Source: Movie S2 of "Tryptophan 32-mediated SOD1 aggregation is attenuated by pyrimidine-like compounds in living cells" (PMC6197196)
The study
The authors examine the role of tryptophan 32 (W32) in the aggregation of SOD1, a protein mutated in some familial ALS, using purified protein and cultured cells. They compare mutants that keep W32 with versions in which it is replaced by serine (S32).

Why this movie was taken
It is a seeding test in living HEK293FT cells. All cells were co-transfected with a fluorescent reporter, G85R mutant SOD1 with W32 fused to GFP, plus a second, non-fluorescent construct. Panels, left to right: empty vector; untagged G85R-S32 SOD1; untagged G85R-W32 SOD1. Only GFP is shown, in greyscale: soluble reporter gives diffuse signal, and reporter gathered into inclusions gives bright compact signal. Widefield, 10x objective, one image every 30 min; the printed clock runs from 00:00 to 19:30 h. Imaging began about 20-24 h after transfection, so clock zero is not the time of transfection. No scale bar is visible in the frames supplied.

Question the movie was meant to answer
How do the amount and distribution of the GFP reporter change over time, and does this differ with the co-transfected construct?

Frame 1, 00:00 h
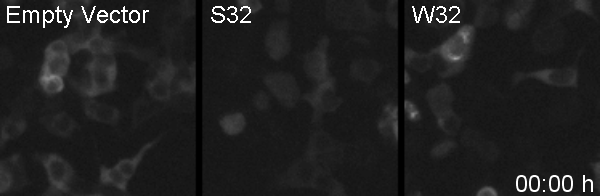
SOD1 is normally a very stable copper/zinc homodimer, soluble in the cytosol, where it detoxifies superoxide. The G85R mutation impairs metal binding and leaves the protein prone to misfold, so chaperones and degradation compete with self-assembly into inclusions. W32 is a solvent-exposed tryptophan, and the experiment asks whether untagged G85R recruits the G85R-W32-GFP reporter into inclusions, and whether this depends on W32 in the untagged partner. The empty vector shows what the reporter does alone.

The HEK293FT cells are already making reporter about a day after transfection, and most hold it in soluble form: signal is dim and diffuse in all three panels. Its cell-to-cell variation probably reflects unequal plasmid uptake. Many empty-vector cells have a darker nucleus, so the reporter is mainly cytoplasmic. S32 cells are mostly faint and even, although one at the panel's edge looks clumped.

With W32, assembly has already begun in a few cells. The enlarged cell carries bright, curved deposits beside its dark, probably nuclear, centre, over a diffuse background, suggesting that soluble and assembled pools coexist; a cell at the panel edge also holds bright clumps. Neighbours remain diffuse. With so few cells, this early difference is only suggestive, and clumping could also reflect higher expression or cell stress.

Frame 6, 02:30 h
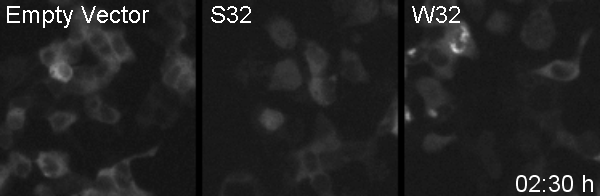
In the W32 cells, assembly is advancing where it had already begun and is starting in another cell. The enlarged cell's curved deposits, still beside its nucleus, have brightened and coarsened into thick clumps over 2.5 h. This fits existing inclusions capturing more reporter or merging, perhaps helped by transport toward an aggresome, though cell rounding could also concentrate the signal. In the same cluster, a dim cell without a focus at 00:00 shows one at its margin by about 01:30, elongated and clear by 02:30, so a cell can pass from diffuse to inclusion-bearing within about two hours. A second small focus, faint at the start, is now distinct between an evenly filled cell and a dimmer cell with a dark, probably nuclear, centre; it probably belongs to the dim one. The elongated W32 cell only reshapes its processes and keeps its reporter diffuse around a dark nucleus, so onset varies from cell to cell.

The S32 cells brighten slightly and more faint ones become visible, consistent with continuing synthesis, yet nearly all stay diffuse; the clumped one remains too close to the edge to follow. The brightest empty-vector cell spreads and rounds again without forming a compact inclusion, so abundant reporter alone has not been enough so far.

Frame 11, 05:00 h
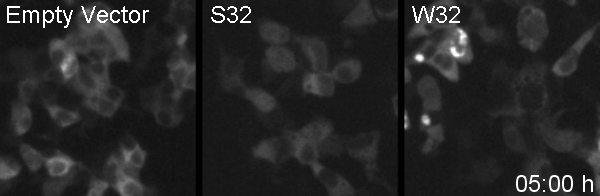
In the W32 cells, reporter keeps concentrating into a few discrete inclusions, which become more compact. The small focus below the cluster grows into a dense, rounded body, its peak signal above background rising about 2.4-fold since 02:30. In other work, mutant SOD1 aggregates grow by recruiting both newly made and existing soluble protein (PMC6991973), which would fit here. The evenly filled cell has drawn away from it, leaving it beside the dim cell with the dark centre, so its host probably holds little soluble reporter. The cluster cell's newer focus goes from elongated to nearly round by about 04:30, probably by compaction, though reorientation could look similar; that cell keeps some diffuse signal around its nucleus. The enlarged cell also keeps both its curved deposits and a diffuse pool, so synthesis may be outpacing capture there.

Its immediate lower neighbour brightens markedly yet stays diffuse around a dark nucleus: contact with an inclusion-bearing cell has not visibly triggered assembly in it. At 05:00 the first tiny specks appear at the margin of a rounded, previously diffuse W32 cell, probably the start of assembly there.

The S32 cells also accumulate reporter and spread, without clear new inclusions. The brightest empty-vector cell shows a changing bright patch as it reshapes, but no stable compact body.

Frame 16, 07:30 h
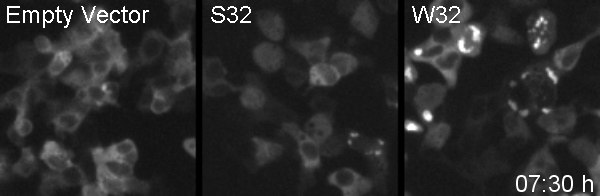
Assembly now starts in cells that had been diffuse, and at many sites at once. In the W32 condition, a rounded cell has distinct peripheral puncta by 05:30, which brighten and coarsen into fewer, larger clumps by 07:30. The large, flat, vacuolated cell follows within about half an hour: foci appear around its margin and intensify as its faint diffuse signal fades. This looks like multifocal nucleation followed by growth and probably coalescence, drawing down the soluble pool. The older inclusions persist, while the enlarged cell's lower, contacting neighbour stays diffuse.

Assembly is not exclusive to W32. One S32 cell, diffuse at 05:00, becomes punctate by about 06:30, and by 07:30 only foci around a dim interior remain. A cell in the empty-vector cluster gains small foci at about the same time, from 06:00–06:30, so the reporter, which carries W32 itself, probably self-assembles occasionally without any untagged partner; in that crowded group, cell overlap or stress could contribute. The S32 event therefore need not mean that S32 protein recruited the reporter. Most cells in both of these conditions remain diffuse.

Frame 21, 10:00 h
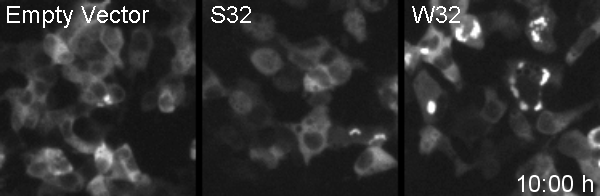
Inclusions that already exist are now maturing: scattered deposits grow and join into fewer, larger bodies, with little new onset. In the W32 condition, the flat, vacuolated cell's marginal foci thicken into bright blocks while its interior stays dark, consistent with continued capture and coalescence; the cell also narrows, which would push deposits together. The rounded cell's puncta likewise merge into coarser clumps. The enlarged cell still keeps both deposits and diffuse reporter.

In the cluster beside it, the cell with the compact focus at its tip fills with diffuse reporter, and by 10:00 the focus has shifted inward to lie next to its nucleus. That fits movement toward an aggresome-like site, although the cell also changes shape. Soluble and assembled reporter therefore coexist in this cell too. The dense, rounded inclusion keeps enlarging; the evenly filled cell now lies across it, but the dark-centred dim cell is still at its side and remains the likelier owner.

The S32 cell's puncta consolidate into two curved deposits, so once begun, assembly resembles that with W32. The empty-vector foci persist and brighten, strengthening the case for occasional reporter self-assembly. Most cells in both conditions remain diffuse.

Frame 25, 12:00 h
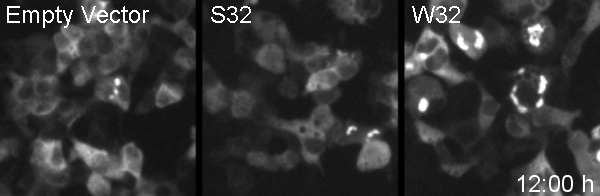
Inclusions that formed earlier are growing and reorganising, and a second S32 cell begins to assemble reporter. In the W32 condition, the flat, vacuolated cell's deposits thicken and draw in around its dark central compartment, probably the nucleus, as separate blocks with gaps, while vacuolated cytoplasm lies outside the ring on one side. That fits capture plus inward gathering, by transport or by contraction of the cell. The rounded cell's clumps gather into one irregular central mass, while the enlarged cell's deposits settle as two bands flanking its probable nucleus.

The dense inclusion's bright area grows by about a quarter from 10:00 to 12:00, so capture continues there; its centre is at the display maximum, so brightness can no longer report growth. At the field's edge, another large, compact W32 inclusion comes into view from 11:00, so its onset cannot be dated.

In empty vector, the foci now lie in what looks like a single diffuse cell, which weakens cell overlap as an explanation and favours occasional reporter self-assembly. The first S32 cell's deposits persist with little growth. In another S32 cell, small foci and a bright streak emerge along the margin by 11:30–12:00. A nearby bright S32 cell rounds up and brightens but stays largely diffuse, probably because its cytoplasm is thicker.

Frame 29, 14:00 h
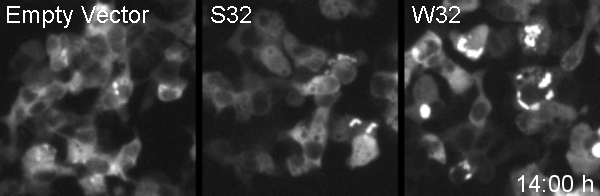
Assembly starts afresh in a W32 cell near the bottom of the field, so onset had not finished. This dim, spread cell still looks diffuse at 12:30, shows marginal foci by 13:00, and by 14:00 is a smaller cell with brighter clumps around a dark interior. That again suggests multifocal nucleation followed by growth, with contraction probably helping to gather the deposits.

Older W32 inclusions rearrange and thicken. The enlarged cell's two bands swing together into an arc along one side, while diffuse reporter persists. In the flat, vacuolated cell, neighbouring blocks on one side close up into a continuous arc around the dark compartment, while others stay separate, so joining is piecemeal. The evenly filled cell narrows and begins to draw away from the dense inclusion, which stays beside the dark centre of the dim cell, as expected if it belongs there.

The second S32 cell's assembly is now clearer: its marginal streak brightens, and a row of further small foci lines up next to it. The large compact W32 inclusion at the field's edge persists against diffuse cytoplasm. The empty-vector foci persist, but most cells in both empty vector and S32 remain diffuse.

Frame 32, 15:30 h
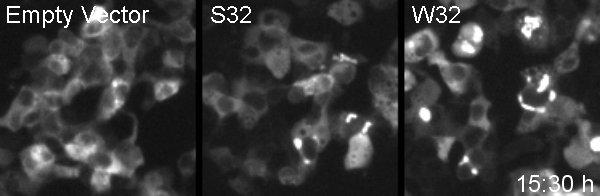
A third S32 cell now assembles reporter, so onset is not prevented where the untagged partner carries serine. Because the reporter itself keeps W32 and also assembles in an empty-vector cell, this may be self-assembly rather than recruitment by S32 protein. This vacuolated cell has only a broad bright patch at 14:00. By 15:00 it has a sharp focus beside a dark, round compartment and a smaller one at the opposite side, and both brighten by 15:30 as the surrounding cytoplasm dims. That fits inclusion growth drawing down soluble reporter, although reshaping could also concentrate it. The marginal foci of the second S32 cell draw into a more continuous streak, which supports the earlier call of assembly there.

In the newly assembling W32 cell, marginal clumps become two main compact foci by 14:30 and then change little, so consolidation is quick. The enlarged W32 cell rounds up and its arc separates into two bodies, again with abundant diffuse reporter; its deposits are being repositioned rather than dissolved.

Empty-vector foci shift around the probable nucleus. Another empty-vector cell, partly hidden by the panel label, gains a very bright cap beside its nucleus by 14:30–15:30; whether this is an inclusion or thick cytoplasm cannot be told. Most cells there stay diffuse.

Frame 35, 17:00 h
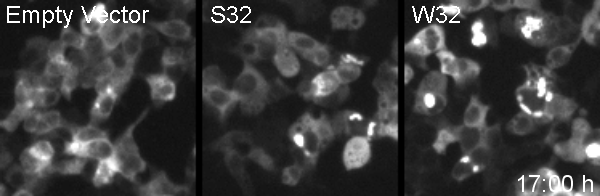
The enlarged W32 cell probably dies here, by breaking up. It rounds into a tight, very bright ball by 16:00. By 16:30 a dense round body lies free below two more rounded bodies, partly hidden by the panel label, and together they cover about as much bright area as the ball did. By 17:00 two abutting bodies remain in the open, with almost no diffuse reporter around them. Shrinkage followed by separation into several round, reporter-filled bodies resembles the fragmentation of an apoptotic cell, and the diffuse pool was probably packed into the fragments. Rupture that released soluble reporter and left bare inclusions is also possible, but the frames do not show the bodies to be inclusions. One death cannot show that the inclusions were toxic.

The cluster cell keeps its compact focus beside the nucleus, with soluble reporter still around it. The dense, rounded inclusion sits against a dark compartment ringed by a thin rim of cytoplasm, which supports the dim cell as its owner; the evenly filled cell only overlaps it.

Elsewhere, deposits mostly persist. The third S32 cell's smaller focus dims, perhaps by leaving focus, while its main inclusion remains. Most empty-vector cells stay diffuse.

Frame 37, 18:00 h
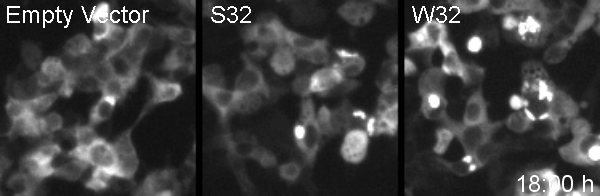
The enlarged W32 cell's remains are coming apart, which strengthens the case for death. One of its two abutting bodies stays put as a single round mass; the other is gone from its side by 17:30. Large, bright round bodies then appear for single frames over the neighbour and beside the remnant, and by 18:00 others lie against the vacuolated cell and the clump-bearing cell near the field's edge. Arriving at full size within 30 min, they are probably drifting fragments, perhaps from this cell, rather than new inclusions, which grew over longer here.

Living W32 cells keep consolidating: the late-onset cell's two foci draw together until they nearly touch, and two of the vacuolated cell's blocks close into one by 17:30. The S32 deposits persist, the second cell's streak now forming a smoother bar. The empty-vector cell's foci give way to one bright patch at one end, possibly by gathering or reshaping, while most neighbours remain diffuse.

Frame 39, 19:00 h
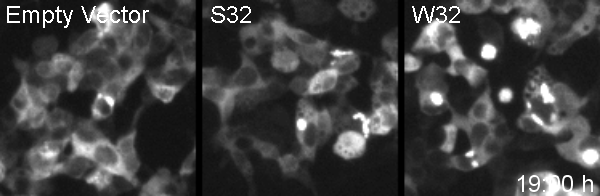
The free bright bodies among the W32 cells behave as debris, while inclusions inside living cells stay put. The enlarged cell's compact remnant moves across open space over the hour without spreading, as condensed cell remains or insoluble aggregate would. The round body against the vacuolated cell comes away by 19:00, so it was not a new inclusion. The one beside the clump-bearing cell no longer stands apart: that cell's bright mass suddenly broadens by 18:30 and bulges on the side where the body lay by 19:00, which is more likely the body overlapping the clumps than the clumps fusing.

The late-onset cell's two foci remain separate, so their approach at 18:00 was not a step to fusion. The dense inclusion persists beside its dark compartment, with soluble reporter around it, and the large compact inclusion at the field's edge also persists.

In S32, the first cell's two deposits lengthen and meet as a jagged chain, by growth or rearrangement, while the third cell keeps its compact inclusion. The empty-vector cell's bright patch spreads into an arc along its dark centre, probably the nucleus; its reporter is being rearranged, and most neighbours remain diffuse.

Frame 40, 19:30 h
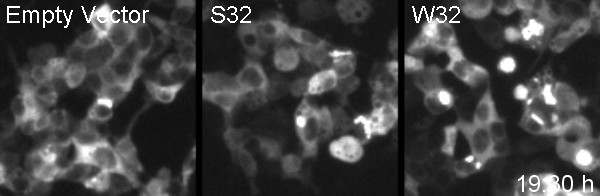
Inclusions in living cells persist to the end of the movie, while free bodies among the W32 cells drift. Two bright round bodies, probably remains of dead cells, move roughly the same way without much change in size, and one comes to rest against the vacuolated cell. The clump-bearing cell's deposits again show as separate lumps with a round body standing beside them, so the mass seen at 19:00 was overlap. The dense W32 inclusion keeps its compact form beside a dark compartment, probably the nucleus, within a thin rim of soluble reporter, and the large inclusion at the field's edge is now fully in view against diffuse cytoplasm.

In S32, the jagged chain bunches against a bright neighbour but does not disperse. The empty-vector cell's arc gathers into a cap beside its nucleus, again rearrangement.

Overall, in these single fields, assembly is earlier and in more cells with W32. It is rarer with S32, where three cells assembled, and with empty vector, where one clearly did and others with bright perinuclear patches are uncertain; S32 and empty vector cannot be ranked safely. That fits W32 in the untagged partner promoting assembly of the reporter, while the S32 events may be self-assembly of the W32-bearing reporter. Unequal expression remains uncontrolled here.

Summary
HEK293FT cells make the G85R-W32-GFP reporter continuously, and each cell's reporter is either kept soluble or captured into inclusions. From 00:00 to 19:30, mean signal above background rises about 3.6-fold with empty vector, 6-fold with S32 and at least 7.5-fold with W32, whose inclusions exceed the display range; this is consistent with synthesis outpacing loss. With untagged W32, a few cells already hold deposits at 00:00. Others begin at about 01:00–01:30, 05:00–06:00 and 13:00. Several start as scattered marginal foci that brighten and gather within a few hours, often as diffuse signal fades, which suggests nucleation at many sites followed by capture of soluble protein. With S32, most cells stay diffuse, but one becomes punctate by 06:30, and others follow around 12:00 and 15:00. With empty vector, one cell shows foci from about 06:00, later gathered into a cap, probably self-assembly of the W32-bearing reporter. Inclusions in living cells persist and rearrange, and some keep enlarging. One inclusion-bearing W32 cell probably dies at 16:00–17:00, breaking into compact bright bodies.

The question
The movie answers this partly. The amount of reporter increases in every condition; empty vector starts about twice as bright as the others, and by the end the three differ by less than 40%. Its distribution differs: inclusions are earliest and most frequent with W32. They are fewer with S32 (three cells) and with empty vector (one clear cell, others with bright perinuclear patches that are uncertain), and the first onset is at a similar time in these two. S32 and empty vector therefore cannot be ranked, and the S32 events may be reporter self-assembly rather than recruitment by S32; in the same paper's Movie S1, W32-GFP without an untagged partner also forms inclusions. The frames at 07:30, 14:00 and 17:00 show the contrast best; by 19:30, free bright bodies inflate the W32 impression. The movie cannot establish direct seeding: there is one small field per condition, W32 already differs at 00:00, and the untagged proteins are invisible, so unequal expression could contribute.

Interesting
1. Some W32 cells keep diffuse reporter beside inclusions for hours, while others seem depleted. Capture may balance synthesis, or part of the pool may resist assembly. I am fairly sure of coexistence in the enlarged cell and in the cluster cell with the compact focus, but not of its cause. Photobleaching inclusions, with and without blocked translation, would measure exchange and capture.

2. Inclusions take two forms: scattered deposits that begin at the margin and draw in around a dark compartment, as in the flat, vacuolated cell, and single compact bodies beside a probable nucleus. They may differ in transport to an aggresome or in nucleation frequency. The forms are clear, the mechanism is a guess. Confocal imaging with centrosome and vimentin markers, with and without nocodazole, would test it.

3. Bright remains outlast a probable cell death, and the diffuse cell touching the enlarged, inclusion-bearing cell did not visibly convert over many hours, although another cell in that cluster gained a focus early. Spread between cells may be slow or inefficient; I hold this loosely, given so few contacts. Death dyes, and adding isolated remains to reporter-only cells for several days, would test it.

